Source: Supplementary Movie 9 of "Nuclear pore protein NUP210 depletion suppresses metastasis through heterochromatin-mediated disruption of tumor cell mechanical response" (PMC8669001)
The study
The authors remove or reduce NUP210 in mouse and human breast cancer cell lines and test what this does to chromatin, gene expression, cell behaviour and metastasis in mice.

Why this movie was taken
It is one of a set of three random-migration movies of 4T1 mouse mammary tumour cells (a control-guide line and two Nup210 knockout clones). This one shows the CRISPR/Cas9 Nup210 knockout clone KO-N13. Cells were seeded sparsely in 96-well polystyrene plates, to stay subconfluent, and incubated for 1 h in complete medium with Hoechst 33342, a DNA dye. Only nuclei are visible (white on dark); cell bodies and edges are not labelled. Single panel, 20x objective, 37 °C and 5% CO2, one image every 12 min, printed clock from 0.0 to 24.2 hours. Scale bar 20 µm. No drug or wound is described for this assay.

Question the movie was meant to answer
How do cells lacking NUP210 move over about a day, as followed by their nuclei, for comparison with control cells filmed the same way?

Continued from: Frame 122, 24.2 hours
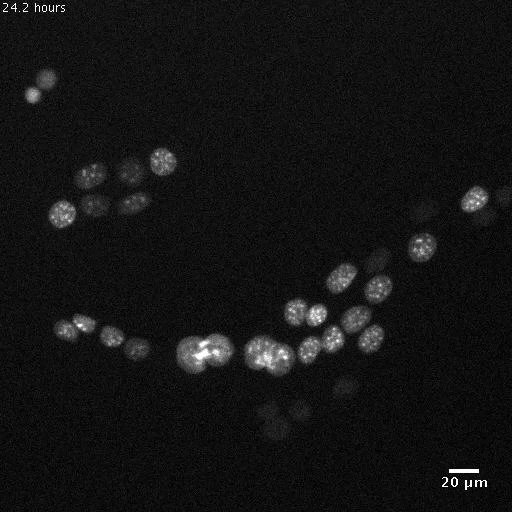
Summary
A 4T1 cell crawls by actin protrusion, adhesion and myosin contraction, carrying its nucleus through LINC complexes, so Hoechst-stained nuclei report its path. The NUP210-knockout cells moved in intermittent individual runs. Neighbours paired and separated within hours (0.2–1.8, 3.0–4.0), and a packed row reopened by 10.2. Persistent runs appeared in several cells: about 33 µm by 4.0 hours, 46 µm by 13.4, and 50 µm in saturated pairs by 15.4 and 19.8. Between runs most cells moved little, and typical movement fell by about half over the day.

Migration was interrupted by mitosis. Ten cells segregated their chromosomes, between 1.8 and 17.8 hours, mostly within about 45 min of condensation, so loss of NUP210 did not block division. Most daughter nuclei decondensed and enlarged, as in early G1. Two saturated cells instead kept their two nuclei together to the end and were probably binucleate. Both pairs migrated toward the chain, and from about 20 hours chain cells shifted away, probably through contact. The upper-left group barely dispersed after 11 hours.

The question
The movie answers it partly. Knockout cells are motile but uneven. Running cells cover about 5–11 µm per 12 min, yet such steps are only a few percent of the total. After drift removal the typical (median) step of well-separated nuclei is about 1.8 µm per 12 min in the first 8 hours, 1.2 in the next 8 and 0.9 in the last 8. Loose groups rearrange rather than scatter: the 0.0, 6.6, 13.4 and 24.2 hour frames show the upper-left group and chain largely staying in place, while both saturated pairs end roughly 100 µm or more from their 6.6-hour positions. The 0.2–0.6 hour frames show why drift must be subtracted.

The control-guide movie, measured the same way, gives larger steps (about 2.3, 2.0 and 1.6 µm) despite a more crowded field, and the other knockout clone about 1.2 µm throughout. This fits slower migration without NUP210. It is one field per line, with different crowding and staining, so it does not establish an effect or its cause. That needs tracks across many fields, with mitotic and probably binucleate cells analysed separately.

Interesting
1. In the chain, division seems to follow dye level. The four dim cells became eight, while ten brighter cells remained ten at 24.2 hours. At 0.8 hours the dim nuclei held roughly a quarter to two-fifths of their neighbours' total Hoechst signal with nuclei as large or larger, so DNA content is an unlikely explanation; ABCG2 efflux is known to lower Hoechst staining [PMC5113006]. Dye or light may arrest heavily stained cells, since low Hoechst doses slow proliferation in another cell line [PMC11468280]. The rule fails elsewhere: the two brightest cells and a speckled lower-left cell also divided. I am fairly sure of the counts, unsure of the cause. Test: vary dye and light, use H2B-GFP without Hoechst, and measure cell-cycle and DNA-damage markers.

2. Both brightest dividing cells left paired, enlarging nuclei that stayed together about 20 hours. Failed cytokinesis is likely, from dye, ploidy or knockout; adherent sisters are possible. One pair has a bright junction from about 5 hours, as soon as its nuclei resolve. An unresolved chromatin bridge, which can make cytokinesis fail [PMC8160109], would fit, as would overlap. The other shows a dark cleft until about 7 hours, so later overlap fits better. The control movie also contains a joined pair of nuclei throughout, without a bright junction, so paired nuclei are not unique to the knockout. Test: label membrane and midbody, measure DNA content, and compare control cells with and without Hoechst.

3. Chain cells retreat ahead of an advancing pair (20–24.2 hours), suggesting mechanical pushing or contact repulsion. Confidence is moderate to low. Test: image edges and E-cadherin with traction-force microscopy, and inhibit myosin.

